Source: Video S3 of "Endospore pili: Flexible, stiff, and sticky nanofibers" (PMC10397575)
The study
The authors use optical tweezers and video analysis on spores of Bacillus paranthracis NVH 0075/95 (formerly B. cereus). These spores carry two kinds of thin surface appendages, S-Ena (micrometres long) and L-Ena (shorter, hundreds of nanometres). Wild-type spores are compared with mutants lacking one or both kinds, or lacking the exosporium, the loose outermost layer.

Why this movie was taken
It belongs to a series, one strain per movie, of spores in water on a glass coverslide. This strain is the ena1ABC deletion mutant, which makes L-Ena but not S-Ena. Imaging is bright-field through a 60x water-immersion objective, with no fluorescent marker; grey levels are transmitted light. In this experiment the authors record Brownian motion and use a focused 1064 nm laser trap to try to catch and move spores. Single panel; no clock or scale bar is seen in the supplied frames, and the frame interval is not stated.

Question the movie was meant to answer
How do spores with only L-Ena behave on glass and towards one another, and how do they respond to the optical trap?

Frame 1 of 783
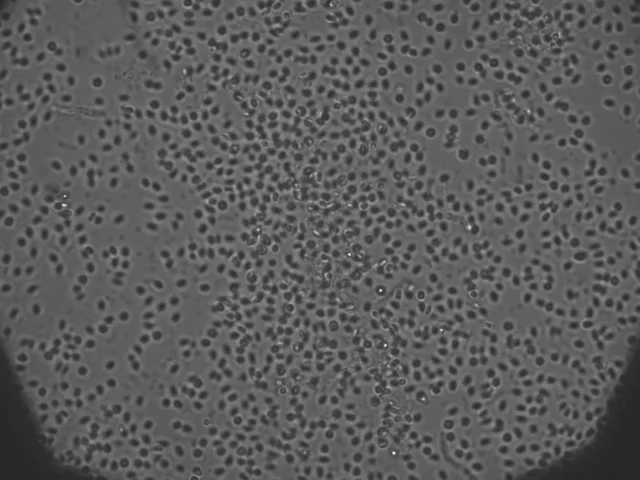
These are endospores, dormant cells with no motility of their own: a dehydrated core wrapped in cortex and protein coat, then the loose exosporium. The dense core refracts light strongly, which makes unstained spores visible here. In the wild type, two kinds of pili extend outward, and known work on this group shows they are tough protein fibres. Deleting ena1ABC removes the micrometre-long S-Ena, so this strain keeps only the short L-Ena, itself too thin to see in bright field. The experiment asks whether L-Ena alone anchors spores to glass or links them to neighbours. A free spore should jitter and be drawn into the laser trap, whereas an anchored one should resist.

At the start, hundreds of spores have apparently settled near the glass, most sharing roughly one focal plane. They crowd through the centre, thinning to either side, and many stand apart while others touch in pairs, short rows or small groups. Without S-Ena, such contacts may reflect settling and crowding as much as adhesion. Round and oval outlines probably reflect different orientations; scattered brighter bodies may be spores at other heights or tilts. A few pale, elongated forms could be mother-cell remnants. One frame cannot distinguish resting from attachment, and no trapping is evident yet.

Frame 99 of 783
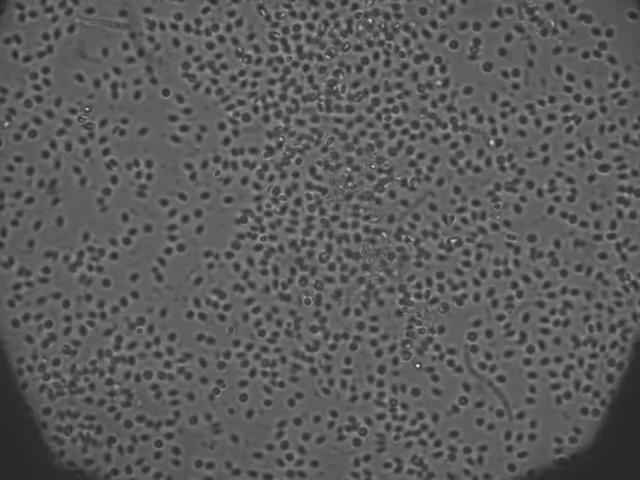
One spore is held by the laser trap while the stage sweeps the rest of the sample past it. Before the sweep the spores lie almost still: nearly all stay within about a tenth of a spore length, though roughly one in six of the crowded middle, against one in forty of the flanks, flickers in brightness as it wobbles. Just before the stage moves, two bright, tilted bodies near the middle give way abruptly to a compact ring, as if the laser had been switched on or a spore had turned end-on.

The layer then streaks by, three to four spore lengths within each exposure, and the ringed spore keeps one position in the optics. Moving water should carry a loose spore off, so this is trapping. That spore was therefore free or easily freed, and its L-Ena neither anchored it to glass nor towed neighbours along. It fades briefly in mid-sweep, so an exchange of spores is possible.

The layer returns with its pairs, rows and groups intact, about ten spore lengths from its starting place after several stops and turns. Holding formation fits attachment by L-Ena or exosporium, or simple resting. After the sweep no compact ring is continuously visible at the focus, so the held spore's fate is unknown; a ringed body sits there again at the end.

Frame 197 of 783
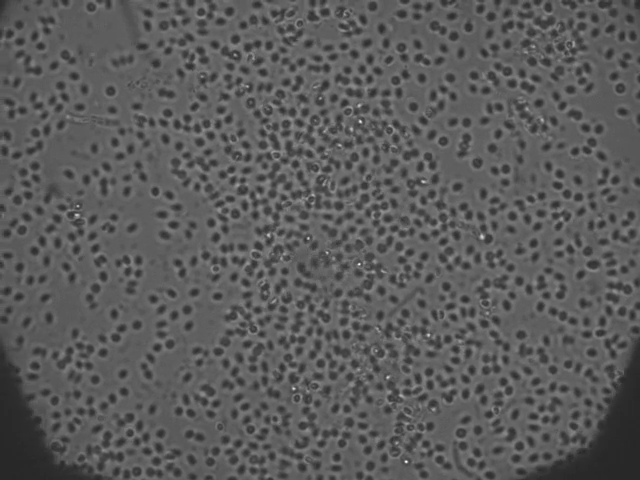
The laser focus is now acting on one spore after another as the stage carries the layer past it, in a slow glide of about ten spore lengths that nearly undoes the earlier net shift. At the same optical position where a spore was held during the fast sweep, spores become ringed or bright-centred, as expected if the beam stands them end-on, and then give way to the next. Changes in appearance there are about seven times those in the surrounding layer.

A blurred, dark patch also forms around that point. It stays within about a spore length and a half of the focus while the layer moves on by several, so loose or stacked spores are probably being lifted or pushed out of the focal plane, with some pile-up carried in by the sample. A whole-field focus change would blur everyone.

Pairs, rows, the bright-body group and the curved filament keep formation, so the trap acts over only a few spore lengths. No spore is held for the whole glide, which suggests that most contacts resist a short pass of the beam, whether through L-Ena, exosporium or crowding. Spores elsewhere keep small gaps and do not gather into larger clumps.

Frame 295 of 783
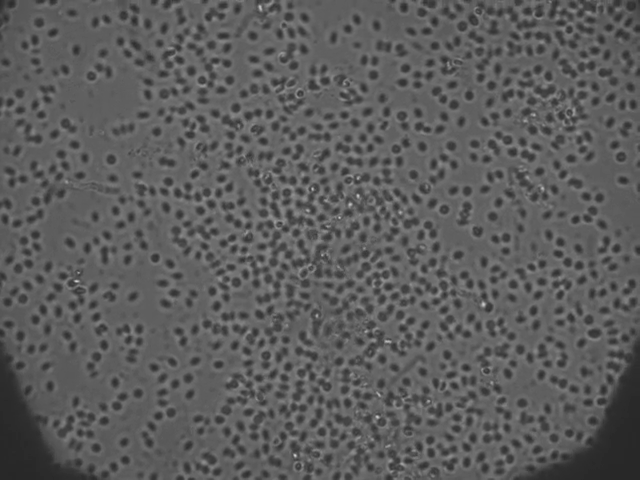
The trap repeatedly catches single spores as the sample sweeps through its arc, first sideways, then at right angles while swinging back. A dark-centred spore stands at the fixed focus while the layer travels about two and a half spore lengths; later a ringed one, then a bright-centred one, each keeps the same place for about one spore length before changing appearance or leaving. Their compact rings fit elongated spores stood on end by the beam.

The holds are brief, and other spores soon occupy the same point. Either surface contact or a collision with the next spore probably ends each one. L-Ena could supply that contact, but so could exosporium. Neighbours only one spore length away pass without being pulled in or towed, so no spore-to-spore link shows.

Flank spores keep their spacing through every turn: the short row by the clearing, the bright-body group and the pale rod-like form arrive together. The dark, blurred filament beside the clearing stays still in the view while spores cross it, so it belongs to the optics and says nothing about the sample.

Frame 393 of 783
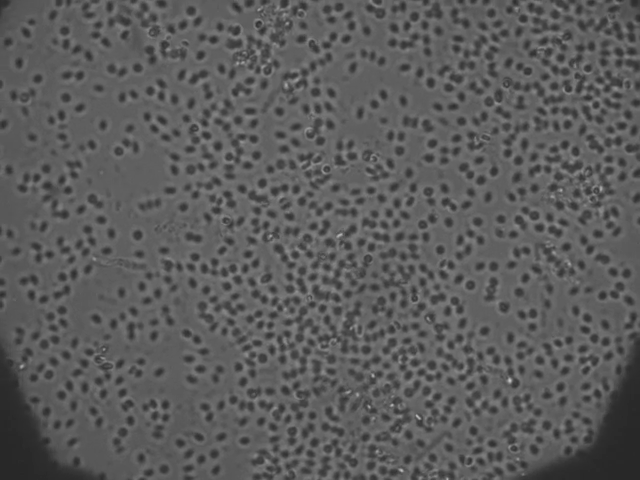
The spores are carried along one axis, swing sideways, then reverse past their starting line, and the trap samples those that cross its focus. Flank landmarks, including the short row by the clearing, the bright-body group and the pale rod-like form, undergo nearly the same net shift, so their contacts survive repeated reversals. L-Ena attachment and simple settling both remain possible.

At the focus, spores behave less uniformly. A close pair of ringed spores leaves with the layer without being separated, so the beam does not overcome whatever keeps them together or on the glass. A bright point just beside the focus then nearly stands still while the layer advances about a spore length, followed by a small ring that holds for a similar distance. Later ringed spores linger and move off. This fits a laser that tilts spores and briefly holds the looser ones.

The patch around the focus blurs and clears as spores enter and leave, probably because some tilt or change height in the beam. Rapid optical changes of this kind are not evidence of germination. Farther off, similar wobbles occur in place and probably reflect Brownian motion alone.

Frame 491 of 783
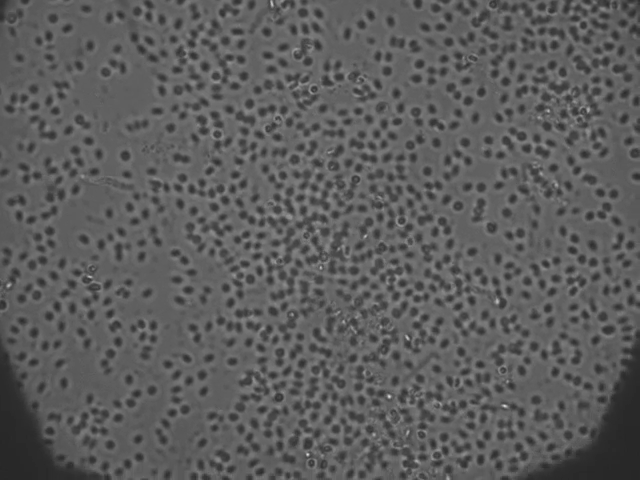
A spore in the middle of the crowd is held at the laser focus for about two spore lengths of transport. As the sample changes direction, it remains a compact ring with a bright centre at the same optical position while neighbours slide by, as expected of an elongated spore stood on end by the beam. A later ringed spore at the same place starts to move and then travels off with the layer, so a visit to the focus can end with the spore rejoining the passing surface.

The holds therefore look reversible and unequal. Some spores may be free enough to stay while the glass moves a little way; others are tilted but remain attached or are pushed on by neighbours. Flexible L-Ena could allow this, but loose exosporium contact would do the same.

The surrounding spores keep formation, with the short row, bright-body group and pale rod sharing almost the same displacement. The trap does not sweep a path clear and no neighbour is visibly towed, so any L-Ena link between these spores is absent, weak or easily broken. One bright body away from the focus dims and returns in place, suggesting a wobble rather than germination.

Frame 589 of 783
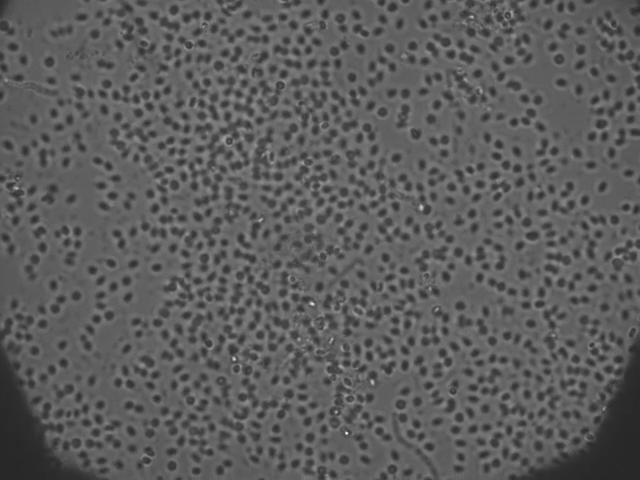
The trap first holds one ringed spore for about one and a half spore lengths, then gathers or detains a looser mass. As a grainy, blurred patch arrives from the crowd, it tightens around the fixed focus and remains there while the layer travels several spore lengths. It then spreads and moves off with the layer. Loose or stacked spores drawn toward the beam and tilted or lifted out of focus would do this; some debris may be included.

The later departure does not argue against a fixed trap. A single focus can hold only so much, and collisions with the advancing layer, a focus change or a retained contact could release the group. No strand or chain of spores is towed behind it, so L-Ena linkage is not shown.

Most spores follow a bent diagonal path totalling many spore lengths with almost no change of neighbours. The bright-body group, the pale rod-like form and the chains and pairs on both flanks keep together, and a blurred rod in the crowd and the returning curved filament keep pace. These bodies are probably held at or near the glass, through contacts that cannot yet be assigned to L-Ena or exosporium.

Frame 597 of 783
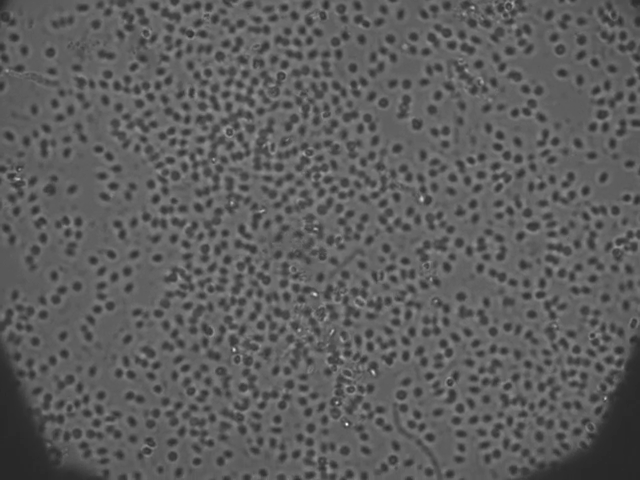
Loose spores at the laser focus rearrange while the surface layer glides about one spore length. The remains of the grainy patch move away with the layer, and the spores left at the focus change from blurred forms until a compact dark one stands there. The beam is probably tilting a new spore into line, but its hold has only just begun and one spore length is a short test.

The patch as a whole no longer stays with the focus. This contrast, a mass departing as a single spore settles into place, fits a trap that detains loose material for a time and then exchanges it. No departing spore drags others in a visible chain.

The short row by the clearing, the bright-body pair, the pale rod-like form and the curved filament shift together, so no spore on the flanks shows slipping or capture. Elsewhere a spore's bright spot fades and returns within a few frames while it keeps its place, probably a Brownian wobble. Such a spore could be held loosely by L-Ena or simple contact without being rigidly fixed.

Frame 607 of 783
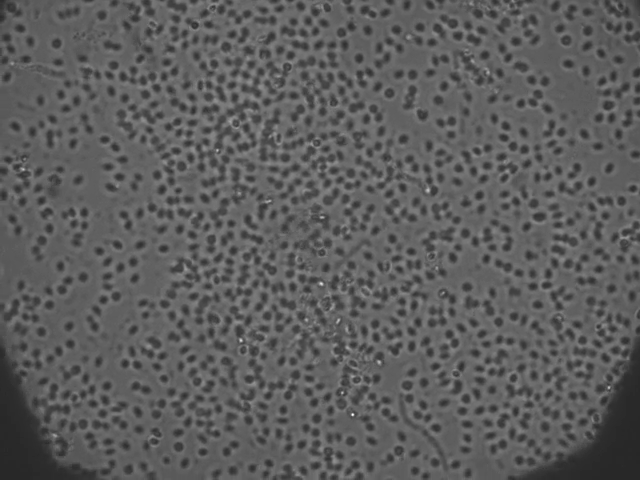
The laser focus now holds a single spore. As the sample glides about one spore length along a steady diagonal, a compact dark-centred spore develops a sharp ring and stays at almost the same optical position for most of that distance. Near the end it begins to slip with the layer by about a third of its length, so the hold is weakening or its surface contact is pulling it along.

The bright bodies in the older grainy patch travel with the surface layer, as they should once they are outside the small capture zone. Their movement and the spore's stillness are not in conflict: the trap is fixed and reaches only the nearest loose spores. Neighbours are not dragged toward it, so no L-Ena linkage shows.

The pale rod within the crowd, the curved filament, the spore beside its bright body and the short row by the clearing keep their spacing. At the clearing's edge, a blurred, ringed spore gains a sharper, darker centre without leaving its group, probably by tilting or shifting in height. Contact there may be flexible, whether through L-Ena or other surface contact.

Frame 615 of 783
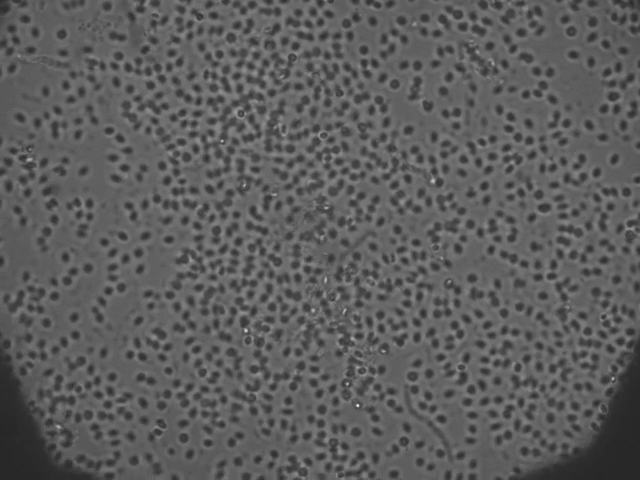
The spore at the laser focus escapes and is carried off with the surface layer. Its dark-centred ring moves away in the direction of transport and then fades as it rejoins its neighbours, leaving the focus without a compact spore. The hold was thus temporary: drag, contact with the passing layer or a surviving L-Ena or exosporium attachment could have overcome the trap. The image cannot say which.

The sample travels a little over one spore length along the same diagonal. The curved filament, the spore beside its bright body and the short row by the clearing keep their spacing, so their surface contacts are not newly tested and no linked group is pulled apart.

The ringed spore at the clearing's edge flickers between a paler and a darker centre while holding its place, so its earlier sharpening was probably reversible wobble rather than a lasting change. In the old disturbed patch, a compact bright body dims to a thinner, elongated form while its neighbours travel with the layer. A loosely held spore tilting or changing height by Brownian motion explains this well.

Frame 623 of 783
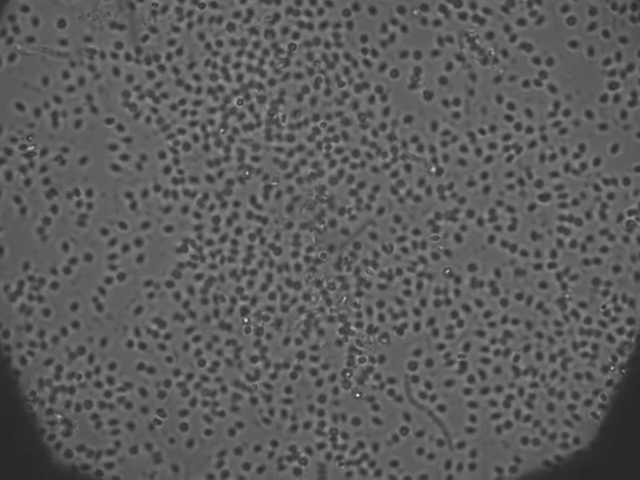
A second spore in the crowded centre, beside the blurred rod, is now held by the laser trap. It appears as a compact ringed body at the focus the previous spore had vacated and stays at almost the same optical position while the layer glides past by nearly one spore length. The rod, the grainy patch just beyond it and the curved filament all travel with the layer. Repeated holding at one fixed point is best explained by the laser, rather than by chance slipping.

Just before, a bright elongated body lay about two spore lengths away and then vanished as the ringed one sharpened. It may have been drawn in and turned end-on, since elongated particles tend to align with a trapping beam, but I cannot confirm they are the same spore.

A spore that can be held this way is not firmly anchored by L-Ena, although a slack contact could survive over so short a distance. Its neighbours pass without being pulled along, so no linkage is evident.

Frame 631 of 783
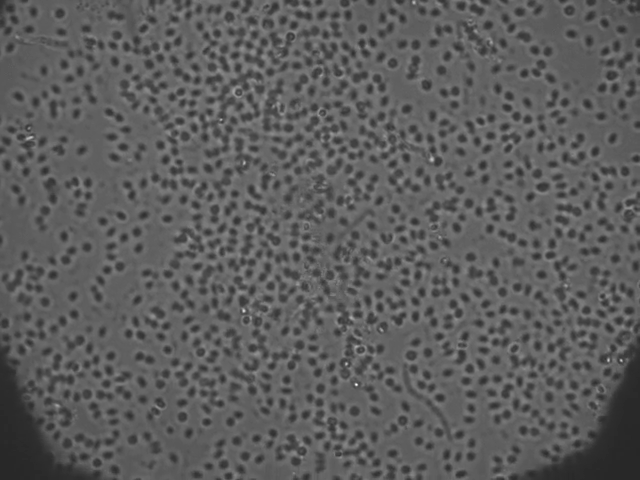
The spore held beside the blurred rod slips with the layer and is lost from the laser focus. It first shifts by about a third of its length in the direction of transport, then its compact ring disappears; no compact spore is clear at the focus for the rest of the interval. Like the previous hold, this one ends after about one spore length. A surviving surface contact or collision may have pulled it free, or it may have tilted out of focus. Its disappearance does not show which.

In the grainy patch nearby, several bright, elongated bodies fade and a diffuse ringed pattern appears, as expected if loose spores enter the beam's surroundings and move out of focus. The surface layer keeps gliding about one spore length, with the filament, short row and bright-body pair in formation, so the wider pattern of contacts is unchanged.

At the clearing's edge, the flickering spore loses its sharp bright centre and dark rim and turns pale, yet still travels with its neighbours. It is probably pivoting or bobbing at a retained contact. L-Ena could provide a flexible tether, but exosporium contact could too. Its earlier reversals argue against germination.

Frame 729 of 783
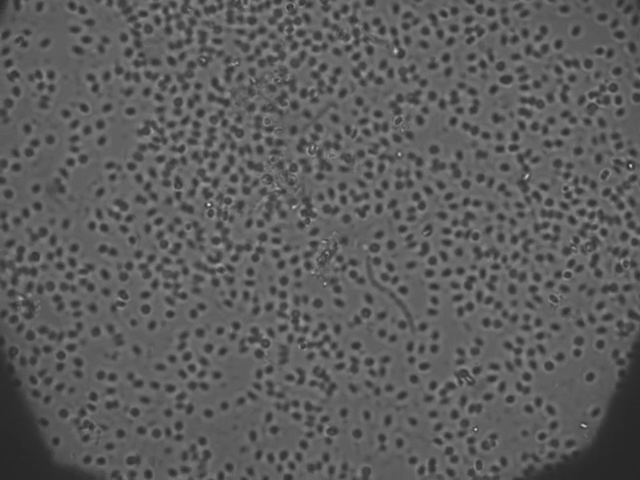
The laser trap catches a succession of spores as the layer travels about twelve spore lengths along a bending diagonal. Its clearest hold lasts about three spore lengths of transport: a ringed spore remains at the focus while neighbours pass, then blurs. Later a dark spore with one bright end stands at the same place for about one and a half lengths. Each is replaced, so the beam evidently holds individual spores for limited periods rather than dragging one spore throughout.

The blurred rod, the curved filament and the spore beside its bright body keep their spacing. The old grainy patch leaves with them, which is expected once it lies beyond the trap's short reach.

A small cluster beside the filament's upper end then arrives. Its ringed spores abruptly become a compact, grainy group as they reach the focus, most likely because the beam tilts or lifts loosely stacked spores. Spontaneous wobble may contribute, but the location favours the laser. The cluster still travels with the layer as a body, and surrounding spores are not dragged. Any L-Ena or exosporium contacts within it are too indirectly seen here to assign.

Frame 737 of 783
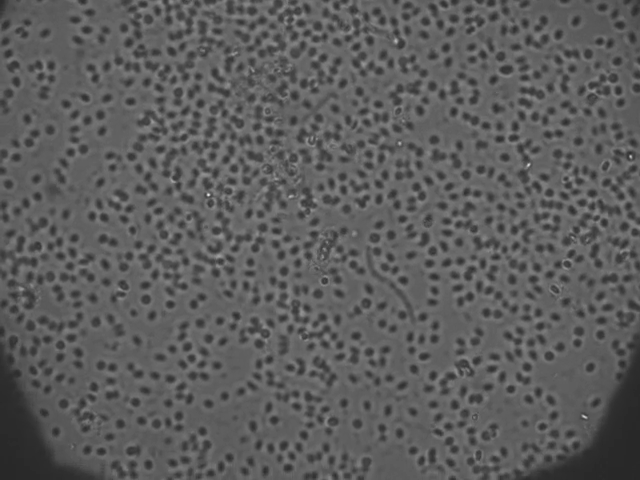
The small cluster beside the filament's upper end is moving through the laser focus and rearranging. The layer glides about one spore length while the cluster's chain turns into a row of rings and bright points, with the beam passing among its members. Loosely held spores tilted end-on would look like this; some natural rotation is possible too.

The ringed spore at the cluster's far tip covers less than half the layer's distance and changes from a bright point to a crisp dark-centred ring. It lies more than two spore lengths from the focus, so it is not the spore directly in the trap. Its slower movement may reflect rotation, slipping, contact with a held neighbour or a weaker optical pull; the image does not separate these.

A pale, out-of-focus body nearby drifts about a spore length toward the cluster, across the direction of transport. It is probably floating free and moving by diffusion or flow, although trap attraction is possible. Other neighbouring spores keep formation and are not dragged, so no L-Ena linkage to them shows. Farther off, a striped spore turns grainy in place, probably a tilt.

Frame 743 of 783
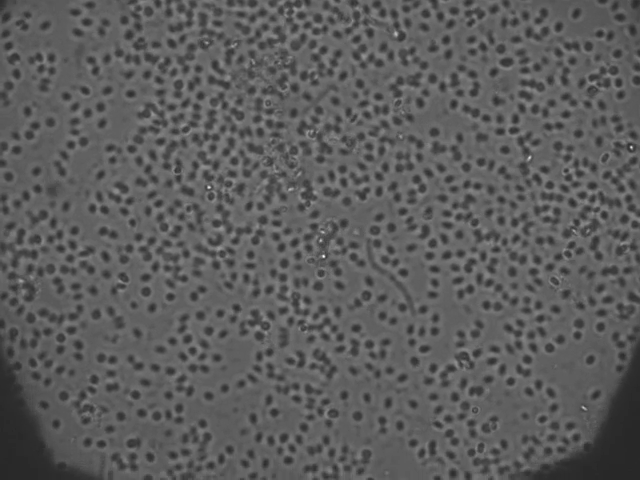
The laser trap now appears to hold one member of the small cluster beside the filament's upper end. As the chain of dark-centred rings abruptly turns into bright points, one point settles at the fixed focus and barely moves while the surface layer glides nearly one spore length. This is likely a spore standing nearly end-on, because the point is compact and sits where earlier spores were held. Such fast optical switching is too quick and local to suggest germination.

The cluster is not pulled along as a unit. Its other bright points move with the layer, and the far-tip spore nearly keeps pace but slips sideways by less than half a spore length. The far tip is outside the focus, so its movement is no test of the hold itself. A ringed spore becomes distinct at the cluster's side, probably by tilting.

The curved filament and flank rows and pairs advance together, so their contacts are unchanged. The pale, out-of-focus body stays almost still as the layer passes, probably because it is not attached to the glass. Spores beside the held one are not visibly towed, leaving no evidence of lasting L-Ena linkage.

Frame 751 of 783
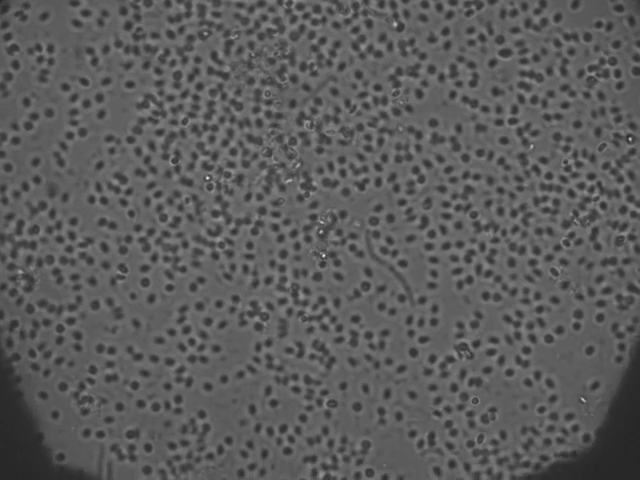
A spore in the small cluster beside the filament's upper end remains held by the laser trap. The surface layer glides about one spore length, yet its bright point stays at almost the same optical position as during the previous interval. A nearly end-on spore would produce this compact point. Another spore tilting into exactly the same place cannot be ruled out image by image, but the continuity makes one held spore more likely.

The far-tip spore travels with the layer, losing its bright ring, and closes to within about one spore length of the held point. This is the layer bringing a new spore toward a fixed trap, not the held spore moving. Its partners, including the cluster's upper bright spore, nearly keep pace, so the held spore does not visibly drag them along through L-Ena.

The pale, out-of-focus body now advances with the layer too, so its earlier stillness is weaker evidence that it is unattached. In the right flank, a bright elongated spore dims in place, probably a wobble, while neighbouring contacts persist.

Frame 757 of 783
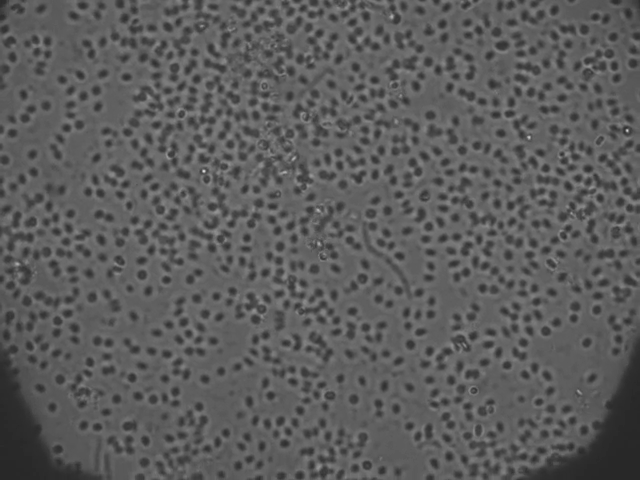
The trapped spore appears to be exchanged. The bright point at the laser focus vanishes almost at once, and a ringed spore takes the same optical position as the sample glides on by about one spore length. The cluster's far-tip spore was only about one spore length away and has probably been drawn into the trap; the old bright-point spore may have turned or left with the cluster. The switch is too fast to follow either spore with certainty.

An exchange would mean that neither spore was firmly fixed to the glass, at least by the end, and that the pair were not bound tightly enough for the first to keep the second away or tow it. Slack L-Ena contacts before capture remain possible.

Among the spores beyond the filament, a pale one becomes dark with a bright slit, while a nearby crisp ring dulls to an irregular dark body, and both travel with their neighbours. Thus tilt alone need not mean capture; these spores probably pivot on a flexible contact that L-Ena or exosporium could supply. The pale, out-of-focus body again keeps pace with the filament, so it need not be floating free.

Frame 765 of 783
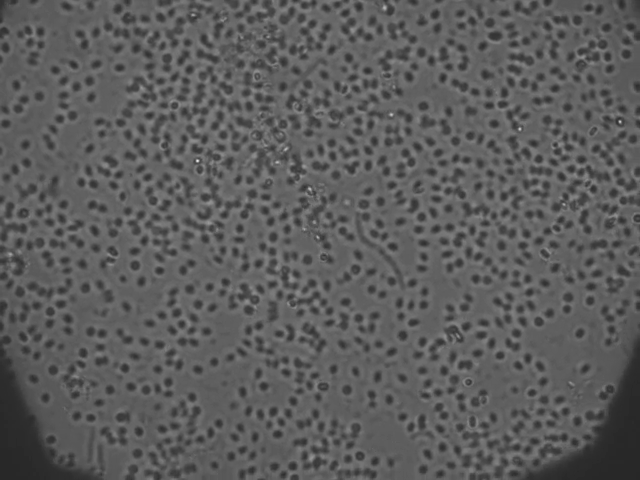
The ringed spore beside the small cluster stays at the laser focus while the surface layer, including the filament and the spore beside its bright body, glides about one spore length. It first shifts by about a third of a spore length toward the passing cluster. Briefly two rings appear, one at the focus and one about a spore length away; then only the spore at the focus remains as a compact, dark-centred ring. The beam may have steadied the same spore or exchanged it for another, so its identity through this step is uncertain.

Whichever spore remains is trapped and leaves the cluster behind. Its former neighbours turn into several bright points, yet mostly travel with the layer, so the gap widens. Any L-Ena or exosporium contact evidently allowed it to separate, and it tows no neighbour.

Elsewhere, a faint spore beyond the filament brightens steadily to a point while keeping formation, probably by tilting or changing height without capture.

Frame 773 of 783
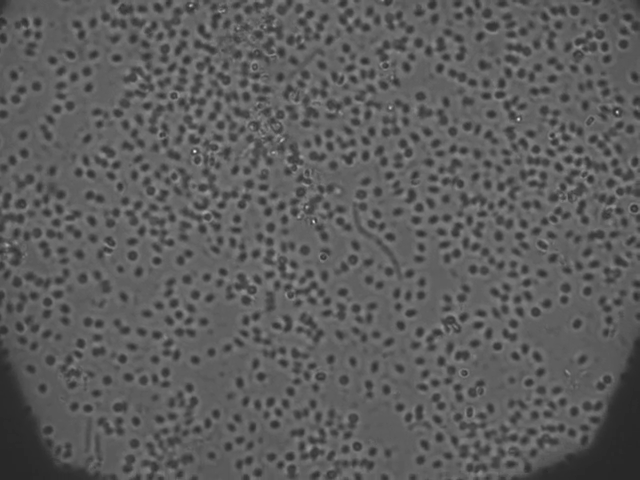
The ringed spore left behind by the cluster is held by the laser trap. It stays at the one optical position used for earlier holds as the surface layer, filament included, glides on by about another spore length. Water moving with the glass should carry a merely loose spore along, so optical confinement explains its lag better than slipping. Its compact, dark-centred ring also persists, as expected if the beam keeps it end-on.

Its former cluster partners travel with the layer or slightly ahead of it, widening the gap, and the nearby dark spore passes without being towed. Whatever contact its L-Ena or exosporium made evidently gave way, and no lasting link to neighbours shows. Other spores captured at this focus behave similarly, but they are still a small sample of a population that mostly keeps formation.

The pale, out-of-focus body drifts about half a spore length toward the cluster, relative to the layer. That again suggests it is unattached, revising my recent view that it simply kept pace.

